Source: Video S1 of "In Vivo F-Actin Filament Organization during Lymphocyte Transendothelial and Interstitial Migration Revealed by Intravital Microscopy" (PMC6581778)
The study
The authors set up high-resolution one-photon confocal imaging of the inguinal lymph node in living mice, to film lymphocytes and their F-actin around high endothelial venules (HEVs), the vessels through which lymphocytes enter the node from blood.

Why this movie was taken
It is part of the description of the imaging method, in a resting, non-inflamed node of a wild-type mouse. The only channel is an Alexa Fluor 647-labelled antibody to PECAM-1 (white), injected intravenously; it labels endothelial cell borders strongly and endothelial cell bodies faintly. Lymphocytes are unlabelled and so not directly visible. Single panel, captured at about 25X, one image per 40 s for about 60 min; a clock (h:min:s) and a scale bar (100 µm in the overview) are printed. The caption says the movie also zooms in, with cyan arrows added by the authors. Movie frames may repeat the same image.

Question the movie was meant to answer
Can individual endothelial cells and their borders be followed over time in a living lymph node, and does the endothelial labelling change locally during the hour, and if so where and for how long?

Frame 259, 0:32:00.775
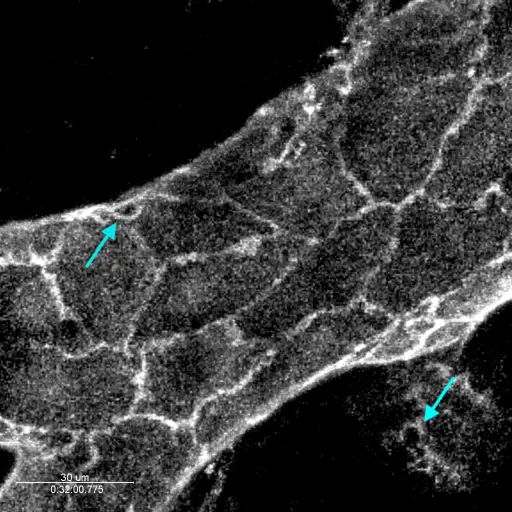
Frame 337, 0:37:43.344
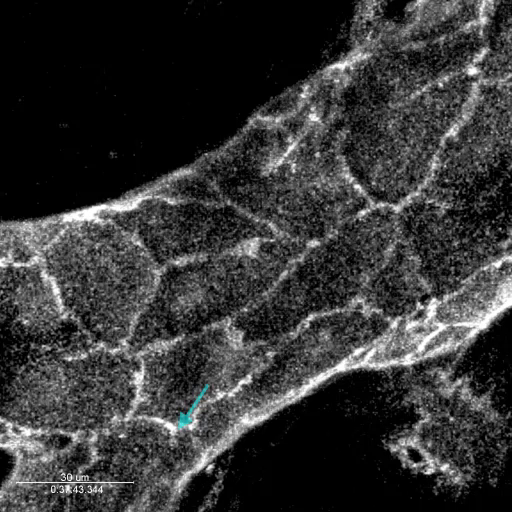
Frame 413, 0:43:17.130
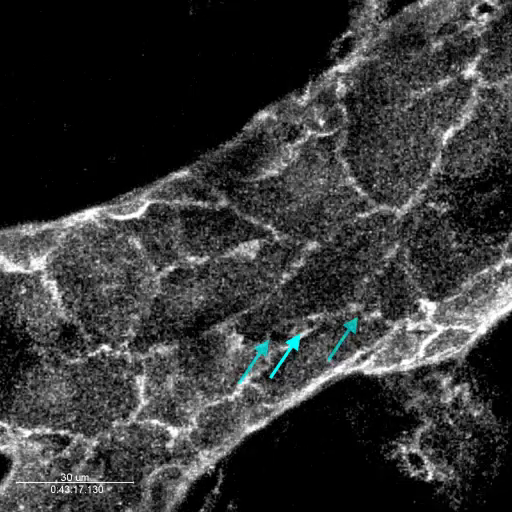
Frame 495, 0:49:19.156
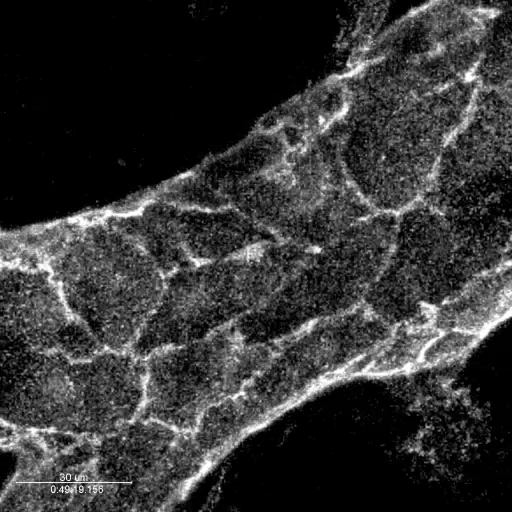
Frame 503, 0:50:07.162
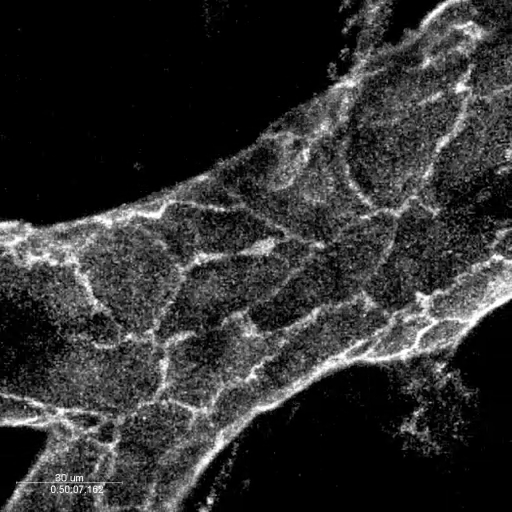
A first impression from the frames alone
The same small stretches of junction open more than once, as if some exits are preferred. Seen: by the notes' measurements, openings recur within about 1 µm at the upper wall (32-33 and 40-42 min), branch neck (39 and 53 min), inner end of the long junction (44 and 51-52 min) and rounded cell border (about 54 and 58:31), while long borders nearby show none. Known: transmigration hot spots are described in other lymph nodes. Inference: a junction that has just resealed may stay easier to open, or local chemokine, a gap in the outer sheath or a multicellular corner may fix the site. The 8-14 minute gaps make one continuous passage unlikely at several sites.

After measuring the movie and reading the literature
Some vessel-wall gaps reopen at the same spot
In one vessel of a resting mouse lymph node, 4 of 14 places where the vessel lining opened a hole a few micrometres wide opened again within about 1 µm of the same place 6 to 14 minutes later, which is more than random placement predicts but rests on a small hand-checked list.

Lymphocytes leave blood for the lymph node by squeezing through the lining of high endothelial venules. In this movie the cells are invisible and only the lining is labelled, so each passage should show as a brief dark hole with a bright rim. The question is whether holes return to the same spot.

What cannot be tested comes first. Because cells are unlabelled, I cannot show that two different cells used one spot. The other movies opened were too short or too unclear to test recurrence.

In this vessel, 4 of 14 opening sites opened twice among 18 openings between 26 and 60 minutes. After drift correction, the pairs lie 0.25 µm apart at the upper wall (33.0, 41.4 min), 0.7 µm at the lower wall (36.4, 42.3), 1.1 µm at the inner end of the long junction (44.3, 51.5) and 1.25 µm at the branch neck (39.5, 53.5). At three sites the border looks closed in between. The rounded-cell border claimed by the first reader opened only once. The lower wall is my addition; its 5.9-minute gap is close to one passage, roughly 5-6 minutes in Figure 3D, so it is the weakest pair.

Random placement on the border network predicts 0.27-0.49 such pairs (p 0.0002-0.002); placement near corners, p 0.0002-0.03; shuffling within 10 µm, p 0.002-0.005. The 13 openings the authors themselves arrowed contain two pairs (p 0.002-0.014 under 2.1 µm). Results against: an unfiltered automatic list has 6 pairs under 1.5 µm (p 0.003-0.04) but p reaches 0.20 under 2.1 µm, and if only a quarter of the border is available p is 0.02-0.11. Focus did not change in event frames.

The best explanation, about 60%, is that successive lymphocytes use preferred exits. Chance on a limited border, or one cell opening the border twice, remain. The causes proposed (easier reopening after sealing, chemokine, a gap in the sheath) are untested; corner preference is not supported.

The source paper reports such pores and averages 30. Its arrows return to two sites, but in the text and Figures 2, 3 and S1 I found no statement on recurrence. Preferred crossing sites in this kind of vessel are already published for labelled cells in the popliteal node (PMC9715433), with mechanism and route left open. What is left is the endothelial view: a micrometre of junction that closes and reopens within minutes. It is a modest, new case of a known kind.

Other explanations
1. Chance recurrence on a limited or unevenly supplied border: about 20%. For: quarter-network p 0.02-0.11; automatic list p up to 0.20 under 2.1 µm. Against: 10-µm local shuffle p 0.002-0.005.

2. The same cell, or one in a pocket under the endothelium, opens the border twice: about 17%. For: multi-cell pockets in the source paper; passage takes roughly 5-6 min, close to the 5.9-min lower-wall gap, where thin arcs appear after opening. Against: gaps of 7-14 min and a closed border at the other three sites.

3. Corner preference alone: not supported. Openings lie within 2 µm of a branch point less often than the network does (0.28-0.50 versus 0.44-0.75); corner-only null p 0.0002-0.03.

4. Focus, drift or display artefact: under 3% (rims, sharp neighbours, unchanged sharpness).

5. A resealed junction primed to reopen: a cause within the main explanation, untested; not separable from a fixed cue with two uses per site.

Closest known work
Nearest: PMC9715433 (2021), opened, checks. Same: several T or B cells cross HEV endothelium at the same site in a resting node; 1.3 T cells per site, hot-spot ratio 0.19 over 3 h; up to 12 photoconversion-distinguished endogenous cells at the same sites in 1.5 h; cites 'exit ramps'. Differs: popliteal node, cells tracked rather than junctions; its authors call the mechanism and the preferred route unknown. Left as new here: micrometre-scale reopening of a visibly closed junction, timed at 6-14 min, in the inguinal node.

PMC9827561, passages opened, a check: neutrophil diapedesis sites compared with random spots on TNF-treated cultured endothelium; ICAM-1 heterogeneity. Differs: inflamed, in vitro.

PMC8437435, abstract only, a check: junctional protrusions as neutrophil hotspots.

PMC9672103, abstract only, a check: mast-cell-driven neutrophil hotspots in inflamed venules.

PMC5031128, abstract only, a check: review of gap opening and sealing.

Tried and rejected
Rounded-cell border recurrence: only one opening seen. Long-junction pair at 44.3 and 53.5 min: 3.75 µm apart. Automatic centre refinement wandered off the vessel or into a dark cell at the upper wall, upper-right wall and long-junction left sites, so visual centres were used there. Overview 0-26 min as replication: too coarse; one plausible opening 8-9 µm from the neck. mmc3: no positive control. Corner preference: not found. Dark patches in the right trunk after 49 min and the off-vessel blob: excluded. Unfiltered automatic list: excess only clear at 1.5 µm.

